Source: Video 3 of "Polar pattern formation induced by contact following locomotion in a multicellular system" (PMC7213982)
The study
The authors use a Dictyostelium discoideum mutant, the KI cell, which lacks all chemotactic activity. They film starved populations, measure how cells move, and compare this with a computer model, to ask how short-range contacts between cells relate to group movement.

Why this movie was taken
It is used to map the local direction of movement across a crowd of KI cells. Cells were spread on non-nutrient agar for about 16 h, then a piece of agar was turned upside down on a glass slide, so a monolayer lies between agar and glass. Single panel: phase contrast (20x objective) with a colour overlay from optical flow, no fluorescence. Hue gives the direction of displacement at each pixel (colour wheel, top left); saturation and brightness are fixed, so colour does not report speed. Every pixel is coloured, including areas without cells. Images every 3 s for 39.5 min, played at about 151x real time; no clock printed, and the file may not show every image. Scale bar 50 µm.

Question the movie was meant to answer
In which directions do the cells move, and does this vary with place, time and local cell density?

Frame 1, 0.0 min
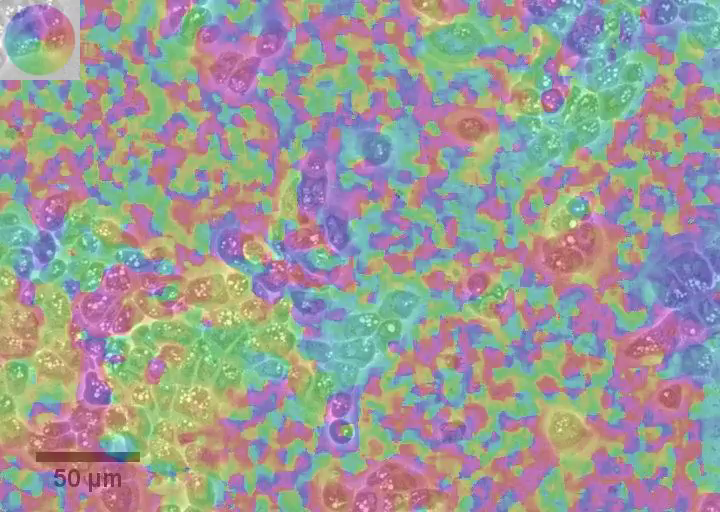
Starved Dictyostelium amoebae crawl here as a single flattened layer between agar and glass, each driven by actin-rich protrusion at the front and myosin-based contraction at the rear. In wild-type cells, starvation normally sets off relayed cAMP waves, and chemotaxis toward them gathers the cells into streams. KI cells lack that chemotactic response, so shared direction must come from something else. The candidate is short-range contact: in other work, a follower cell orients to the tail of the cell ahead, and the adhesion protein TgrB1 and its partner TgrC1 have been implicated. The movie will test whether direction is shared among touching cells, and whether that depends on crowding.

The population is already uneven, with packed groups, short files and isolated cells separated by bare substrate. In the largest crowd, many adjoining cells share similar headings, yet a compact block of several touching cells moves nearly opposite to its neighbours. Order is therefore local, with no single heading across the field. Scattered single cells point in various directions. The fine mosaic between cells is flow noise from empty substrate, so only patches over cell bodies count. One frame cannot show whether these groups persist or who follows whom.

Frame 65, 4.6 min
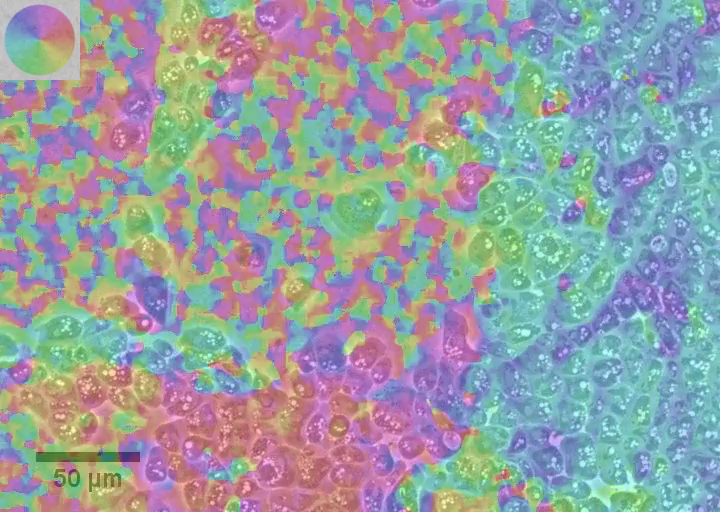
A dense crowd of KI cells has advanced into the open ground as a coherent sheet. Over the first few minutes its cells fill the right third of the field, most heading leftward while those along the exposed margin veer more downward. The lower crowd has meanwhile swung from largely downward to rightward movement, so by 4.6 min the two bodies have met head-on. Headings are mixed where they meet, with some cells turning upward and others downward, as if opposing traffic is being deflected.

Opposite flows this close together argue against drift of the agar. Since these cells cannot chemotax, the alignment fits contact-guided following, although mechanical pushing within a packed layer could contribute. A narrow file of cells crosses the crowd up and to the left, possibly a follower chain. Scattered cells still differ in heading, so order goes with crowding, but because the crowd migrated in, this does not yet show that density creates it.

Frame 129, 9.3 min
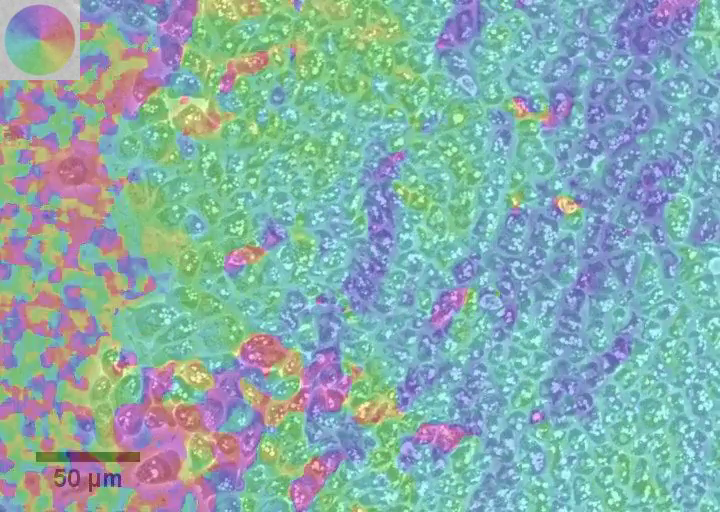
The leftward crowd is overrunning the open ground and absorbing or breaking up the groups it meets, so one broad heading now spans most of the field. Its margin advances about 150 µm, with broad, thinly spread cells at parts of the edge, as expected of cells protruding onto free substrate.

The two encounters differ. An upper group moving rightward at 6.1 min shows headings graded from rightward through downward to down-left as it touches the sheet at 6.9 min, and by 7.7 min down-left motion dominates there. Its cells probably turned on contact, although mixing or replacement could contribute. The lower group keeps heading right until about 7.7 min, then fragments into a patch of mixed headings. Contact alone therefore does not align cells immediately; local numbers, or how a cell meets a neighbour's front or tail, may matter.

Inside the sheet, files of cells angle up-left and a few single cells still move against the majority, so pushing by the crowd does not simply carry every cell along.

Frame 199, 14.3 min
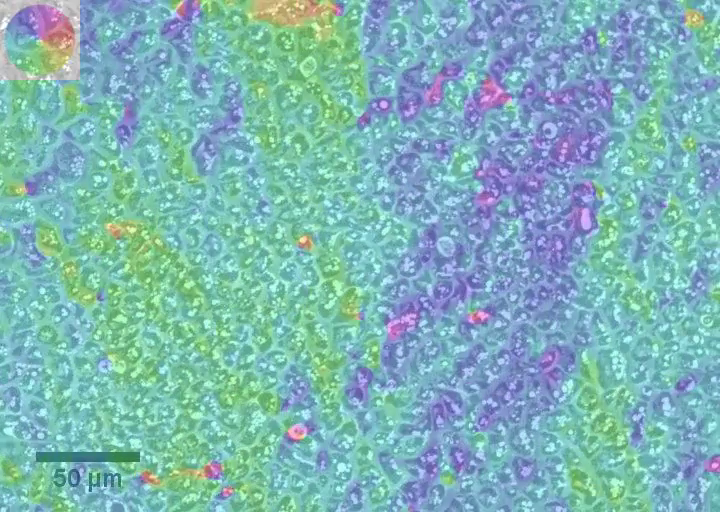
The crowd closes over the last bare substrate by about 13 min, making an almost continuous layer in which nearly all KI cells head leftward. Its front crossed the field at about 30 µm/min, somewhat faster than the cells inside it crawl (about 23 µm/min), as expected if the edge also recruits cells lying ahead. In other work, KI bands incorporate randomly moving cells at their front (PMC3725511). Broad, flattened margin cells give way to smaller, tightly packed ones as the cells behind fill in.

The opposing lower group does not turn all at once. At 10.1 min its remaining rightward and up-right movers form a narrow file between crowd regions; this shortens and breaks up, leaving a few isolated counter-movers by 14.3 min. File formation probably reflects followers sharing a leader's path, while the dwindling numbers could mean turning, dispersal or exit from view.

Order is still not uniform. The up-left files merge into a broad diagonal band beside cells heading left or down-left, with an abrupt border in places. The pattern of headings drifts only about 5 µm/min, far slower than the cells, so cells must stream through the band and change heading as they cross its borders. Such a near-standing pattern could come from neighbour alignment or from something fixed in the agar; the movie cannot tell. Crowding thus favours local alignment without imposing one exact direction.

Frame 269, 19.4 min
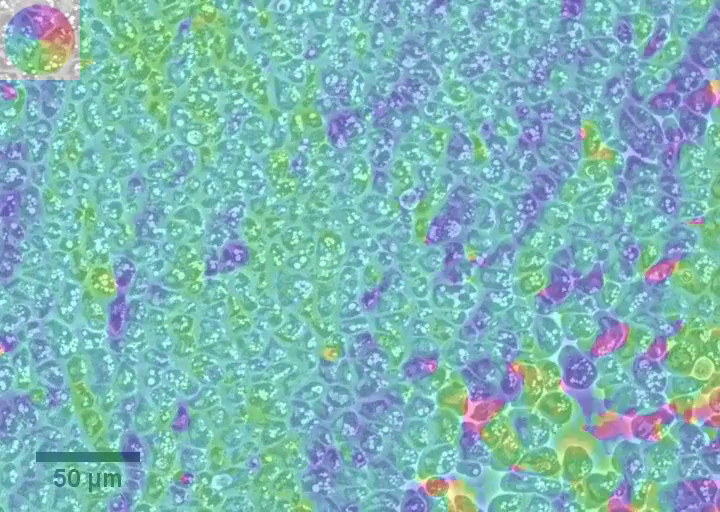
The packed layer becomes more uniformly leftward while its trailing side begins to loosen. The diagonal up-left band holds nearly in place until about 17 min while cells keep streaming through it, then breaks into short files; the down-left region also shrinks. Since these cells cannot chemotax, neighbours are probably still adjusting to one another by contact. Pushing alone does not carry cells along: a small rounded cell, about 8 µm across, stays within a few micrometres between about 16.9 and 18.7 min while its neighbours travel roughly 40 µm past it.

Around 17.7 min, gaps open at the lower right, and by 19.4 min larger, well-separated cells there head up, down and right beside leftward ones, while the dense layer stays aligned. Order thus falls where crowding falls, as expected if frequent contacts sustain it. The rear of the crowd is probably arriving, about 18 min after its front passed the same edge; in other work, KI bands leave cells behind at the rear that revert to random motion (PMC3725511). Some gaps may also open locally, because the loosening spreads inward faster than cells crawl and a short file moving up or up-right forms nearby about when the first gaps show. Flow colour within the gaps themselves is not cell movement.

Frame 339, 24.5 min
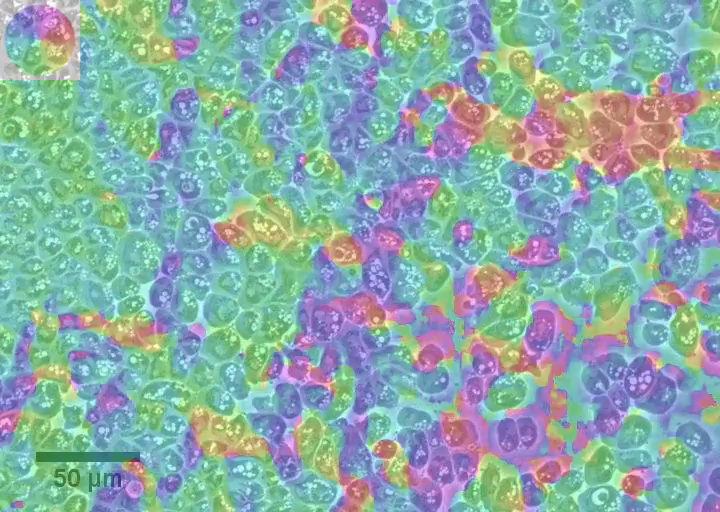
The crowd's rear now sweeps through the field, and its single leftward flow breaks into smaller groups with different headings. The shared heading is lost at the right edge by about 19 min and at mid-field between about 21 and 23 min, so the rear travels at roughly the speed at which the front came in. A dense ordered band is therefore passing and leaving disordered cells behind it. Well-separated, more broadly spread cells extend inward from the lower right, with bare substrate between some of them by about 22.5 min. The still-packed cells ahead remain mostly leftward or down-left, though they too are less tightly packed by 24.5 min. An up-left to upward band of cells forms along the border between packed and loose cells, shifts inward with it until about 22.5 min, holds there until about 23.8 min, then fragments.

Lower density does not simply abolish order. In the loosened upper right, an up-right cluster at 21.9 min is followed by a rightward group, and by 24.5 min a band of more than a dozen touching cells heads right or down-right against leftward neighbours. Such a reversal without chemotaxis fits local contact-guided following, with room for a few divergent cells to recruit others. I cannot tell whether these cells turned or some entered already moving rightward. My earlier link between crowding and order therefore applies better to the single shared heading than to alignment within small groups.

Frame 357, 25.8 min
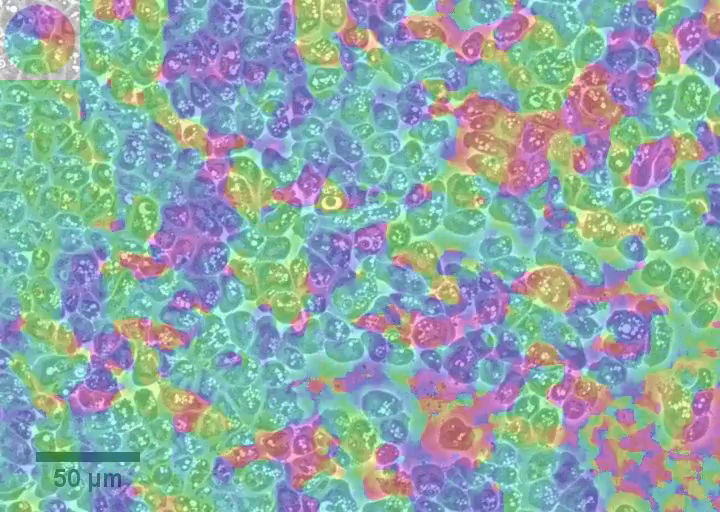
The rightward group loses its cohesion as a single stream but not its heading: within about 30 s its band of touching cells splits into short files angled right, up-right and down-right, with leftward and down-left cells between them. By 25.8 min roughly a dozen cells form a rightward to up-right cluster again in much the same region. Because cells moving right should have carried the patch along, its near-fixed place suggests turnover, with some cells leaving while others turn or join. I cannot follow individuals well enough to tell these apart.

Further ahead, the packed cells diverge too. Up-left to upward movers, scattered at 24.5 min, gather into a sizeable patch near the upper margin and another below it, confining the uniform left to down-left flow mainly to the leading side. These cells are still touching, so loss of the common heading does not require open gaps. Local contact-guided following could still align each patch. Bare substrate meanwhile widens at the lower right.

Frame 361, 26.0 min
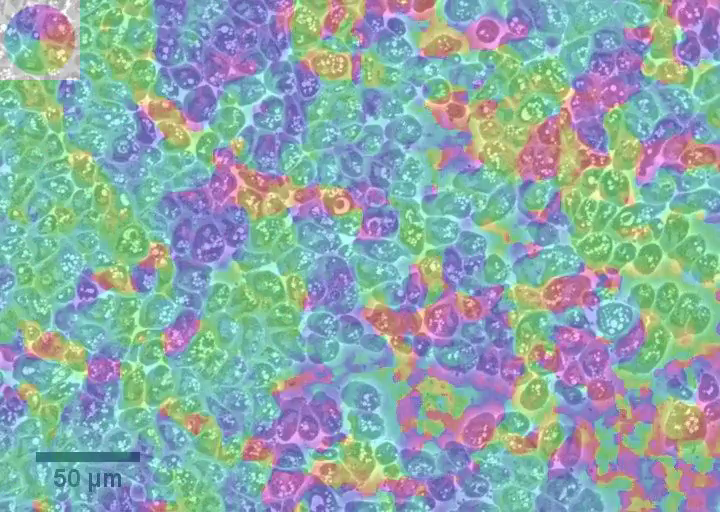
The packed layer is now sorting into small lanes as well as patches, with opposing cells sliding past one another while in contact. In the middle of the field, two or three cells heading right to down-right join end-to-end with a cell carrying a large vacuole. They form a short file angled right through left- and down-left-moving neighbours. The vacuolated cell shifts by only a few micrometres as its heading changes from down-right to right, while the cells behind it close up. That fits contact-guided following, although squeezing through a shared gap between opposing cells could also line them up. Just below, a cell keeps heading upward and does not join, so nearness alone does not recruit a cell.

The rightward cluster at the upper right loses its common heading within seconds: its leftmost cells turn downward, others head upward, and only a small core stays rightward. Beside it, roughly a dozen touching cells share a down-left heading. Meanwhile the up-left patches persist, so local agreement can be fleeting or stable.

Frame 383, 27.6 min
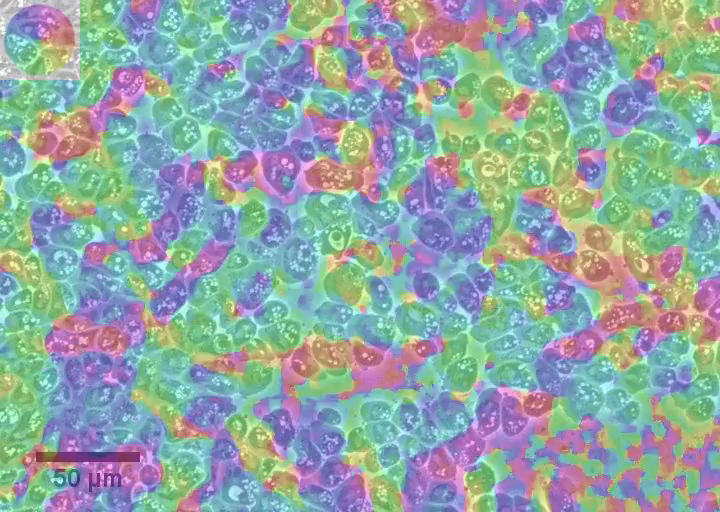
The cells are changing heading faster than they travel, which makes turning easier to separate from replacement. At the right, the down-left group of touching cells persists until about 26.6 min; by 26.8 min an oblique band heading right to down-right occupies much of its place. A ring-vacuolated cell, probably the same one throughout, shifts roughly 15–20 µm while its heading swings from down-left to this new direction. So at least some members probably repolarise rather than being swapped out, as contact with a turning neighbour could cause.

Just ahead, a second vacuolated cell moves down-left, slows, then turns down to down-right as about ten touching cells come to share its heading. The mid-field vacuolated cell does the opposite: it leaves its short rightward file and heads down to down-left, so that file was transient.

Lower down, a broadly spread rightward cell beside bare substrate at 26.8 min is succeeded by a file of about four. Following or a shared free edge could align them.

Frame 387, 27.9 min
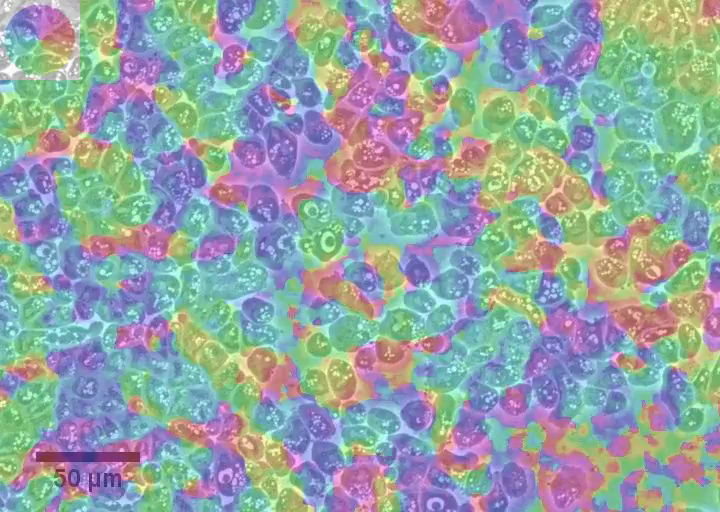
A new rightward cluster grows inside the packed layer, and here one turning cell can be followed. At 27.6 min, in the upper middle of the field, an elongated granular cell already heads right while the cell touching its upper flank moves down. That neighbour slides a few micrometres downward against it, swings through down-right, and then travels right beside it. By 27.9 min about six to eight touching cells share right to up-right headings, several in space where up-left motion prevailed. This supports repolarisation on contact, here side by side rather than nose to tail, although pushing could contribute and some members may have arrived by exchange.

Recruitment remains selective: just below, the mid-field vacuolated cell and its neighbours keep moving left to down-left past the cluster.

The lower file of four divides: its rear pair turns down into the adjoining bare gap while the front pair continues right. Free space can therefore probably compete with following. The oblique right to down-right band further right persists.

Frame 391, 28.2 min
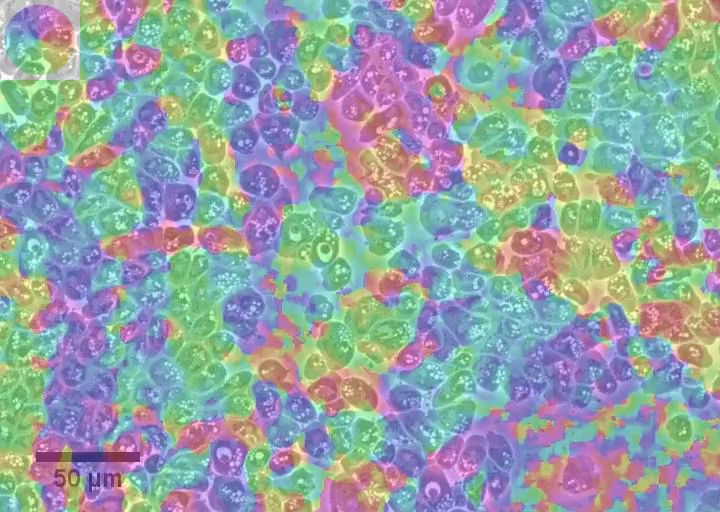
The rightward cluster in the upper middle expands to about a dozen touching cells, fanned from up-right at its top to down-right at its base. Up-left movers just behind it pull away, and what looks like bare substrate widens between the two groups. This strengthens the earlier idea that diverging cells can themselves open gaps in the layer.

Two more turns can be followed below it. A small cell travels roughly 13 µm, first up-left, then left; on reaching the slowly descending mid-field vacuolated cell it swings downward alongside it. Lower down, two touching cells turn together from downward to rightward, the front one elongating along the new course. Both fit repolarisation through contact, though an obstacle or the open space beside them could also redirect them.

Contact does not guarantee agreement: nearby, a right to down-right cell turns downward while the cell touching its upper side turns right. Meanwhile up-left movers beside the lower-right bare area form a more uniform patch.

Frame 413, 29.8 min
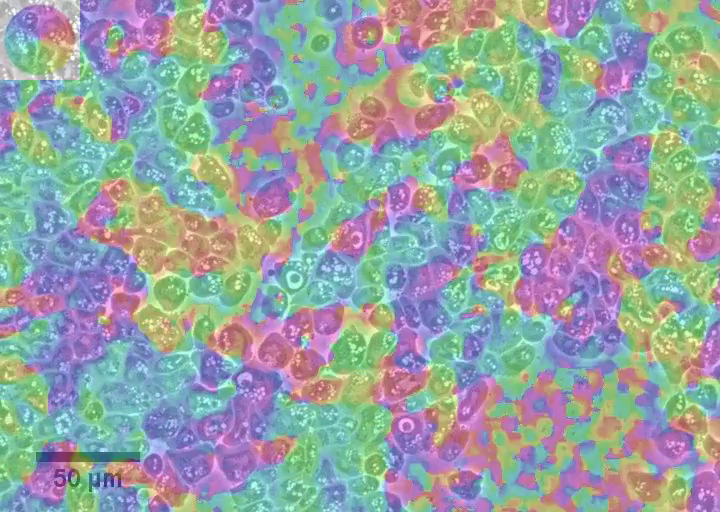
The layer now opens and refills in places while direction turns over locally. In the upper middle, the rightward cluster moves up and away from the leftward to down-left cells below, and the bare ground between them grows and reaches almost to the upper margin by 29.8 min. This supports the idea that divergence opens gaps. A broad cell enters it from below, heading up to up-right, whereas a smaller gap further down shrinks as rightward cells gather there.

At mid-field, a small-ringed vacuolated cell touching the large-vacuole cell first moves down-left with it, then turns right around 28.7 min, and is probably the elongated cell heading up-right past it by 29.8 min. Its neighbour keeps creeping down-left, so prolonged contact did not bind their headings.

Left of them, a rightward file of about three gives way to a right to down-right cluster of about a dozen, probably by recruitment, though arrivals could contribute. The oblique band further right is replaced by an up-right to upward patch, where upward movers probably met it.

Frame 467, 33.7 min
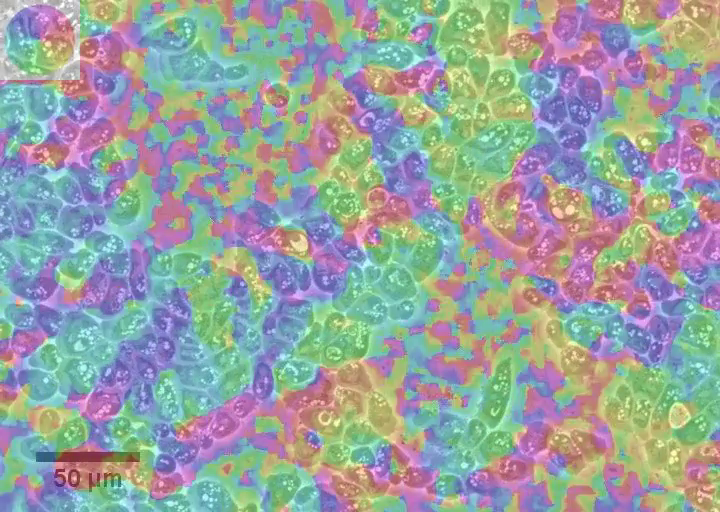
Divergent headings now tear the layer open in two places, and cells quickly spread into the resulting spaces. To the right, up-right cells swing to rightward by 31.1–31.8 min while neighbours to their left keep moving left. At the border of the lower-right bare area, about half a dozen touching cells then share a downward heading and enter it. By 33.1 min fresh bare ground separates all three groups, strengthening the idea that divergence opens gaps. One member of the downward group stretches out along its path, as a strongly polarised cell would.

The mid-field vacuolated cell, probably the same throughout, creeps about 30 µm left and up, reaches the enlarging upper gap, then turns right by 31.8 min and retraces much of its way along the gap's edge. It has therefore repolarised, through contact or the free edge.

A broad left to down-left flow re-forms at mid-field by 31.8 min, then splits into up-left and downward lanes, so shared order can recover briefly.

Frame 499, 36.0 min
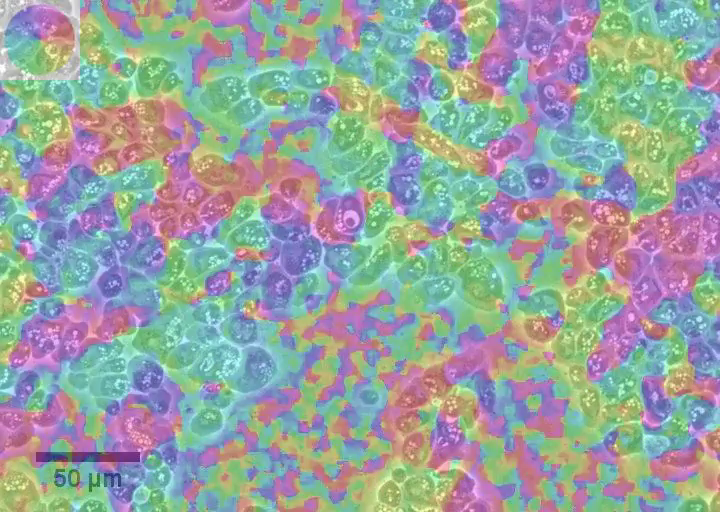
The layer again opens where neighbours diverge and refills where a turned group heads into free ground. In the lower middle, a down-right group of touching cells swings right and shifts roughly 40 µm, while cells to its left move left or up-left. The bare areas join into one wide space, further support for divergence opening gaps.

The upper gap does the reverse. Left of it, up-left or leftward motion gives way by 34.9 min to down-right, then rightward motion in about a dozen touching cells, which advance into it, while a leftward file enters from the opposite side. Turning and exchange both probably contribute. The mid-field vacuolated cell goes on rightward roughly 30 µm along the gap's lower edge, so its new polarity persists.

At the right, a dozen or more down-left cells press in from the upper margin and abut a right to up-right cluster, yet both keep their headings, with an upward lane alongside. Opposed groups can thus touch without promptly aligning, perhaps because cohesion within each outweighs contacts across the border.

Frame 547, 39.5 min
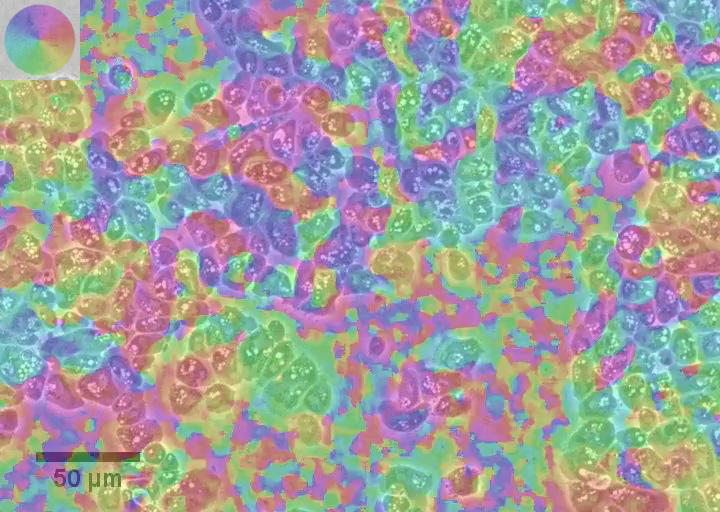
The crowd ends the movie as a shifting mosaic of locally shared headings with no net direction, while neighbours keep closing the gaps that divergence opened. In the upper middle, a dozen or so touching cells head up to up-left by 37.8 min, and by 39.5 min cells have filled most of the upper gap. The mid-field vacuolated cell turns from rightward to leftward or up-left by 37.2 min, so its rightward polarity did not last as I had suggested.

At the left, leftward flow gives way from about 37 min to right and down-right files, then a broader patch. Turning and exchange remain inseparable there. Broad, thinly spread cells, probably one group, cross the bare area leftward to down-left and by 39.5 min abut these rightward cells, still opposed.

The clearest alignment by contact happens away from the crowd. On bare ground to the right, a cell moving up-right meets one moving down-right at about 37.9 min; within about 15 s both head right, side by side, and they cross roughly 15–20 µm before rejoining other cells by about 38.7 min. A third cell touching them keeps heading down-left and is left behind. No crowd pushes this pair, though the open ground ahead could guide them.

Without chemotaxis, local agreement thus keeps forming and dissolving. That fits contact-guided following, though pushing within packed groups and free edges could contribute. Density favours one common heading, but the movie alone cannot prove that it causes it.

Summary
Starved KI cells cannot chemotax, so they must set direction by other means. In other work, a follower orients to the tail of the cell ahead, with TgrB1 and TgrC1 implicated. At 0.0 min the cells form groups, short files and singles, with only local agreement. A dense, ordered band then passes through. Its front enters from the right, crosses at about 30 µm/min while its cells crawl at about 23 µm/min, and by about 13 min covers the last bare substrate. Nearly all cells then head left, apart from diagonal up-left lanes and a few counter-movers. The up-left region drifts much more slowly than the cells, so cells stream through it. From about 17.7 min the rear of the band arrives; it sweeps the field at about the speed of the front and leaves patches and lanes by 26.0 min. Other work describes KI bands that incorporate randomly moving cells in front and leave cells behind that revert to random motion (PMC3725511).

Some recognisable cells turn while touching neighbours, so at least part of the change is repolarisation rather than exchange. Two cells that meet on bare ground at about 37.9 min take up one heading within about 15 s. Diverging groups open gaps, which other cells enter (29.8–36.0 min). At 39.5 min the cells remain a mosaic of small, short-lived aligned groups. Contact-guided following fits this, but pushing, free edges and arrivals could contribute.

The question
The cells move in all directions, but direction is shared locally and varies with place and time. Polarity across all cells (1 means one heading) rises from about 0.1 at 0.0 min to nearly 0.9 at 19.4 min and falls back to near zero by 39.5 min. The 19.4 min frame shows the clearest common heading, mostly leftward in the dense layer, with mixed headings among loosened cells at the lower right. The 26.0, 29.8 and 39.5 min frames show patches of opposed headings, including among touching cells.

The movie therefore answers clearly for place and time, and partly for density. Fully covered areas are the most aligned, yet small groups align beside bare ground and packed cells can diverge. In the half of the field the rear reaches last, the shared heading is mostly lost about 1–3 min before bare gaps open, although packing was already loosening. Density also changes with the band's arrival and passage, so its effect cannot be isolated here. The molecular basis of contact is not tested in this movie; in a companion movie of a tgrb1 null population no such band appears in 75 min, whereas one crosses a companion KI movie.

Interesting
1. Opposed groups touch without promptly aligning (36.0, 39.5 min). Cohesion within a group may outweigh contacts across its border, or head-to-head contact may not steer cells. In other work on colliding KI bands, some cells keep their direction and others reverse (PMC3725511). I am fairly sure of the observation but unsure of the cause. Tracking sparsely labelled cells with a front marker, in TgrB1/TgrC1 mutants too, would test this.

2. Some cells carry one large, ring-like vacuole (26.0, 29.8 min); the one followed at mid-field creeps and reverses repeatedly. It could be a swollen contractile vacuole, a large endosome or a sign of stress under agar. The structure is clear, but its identity and any link to turning are guesses. Contractile-vacuole markers, fluid-phase dextran and osmotic shifts could separate these.

3. Bare ground widens where neighbours diverge, then partly refills (29.8–39.5 min). Gaps and headings may feed back on each other. I am moderately confident that divergence opens gaps, less so that edges steer cells. Making gaps by laser ablation and tracking the bordering cells would test the second step.

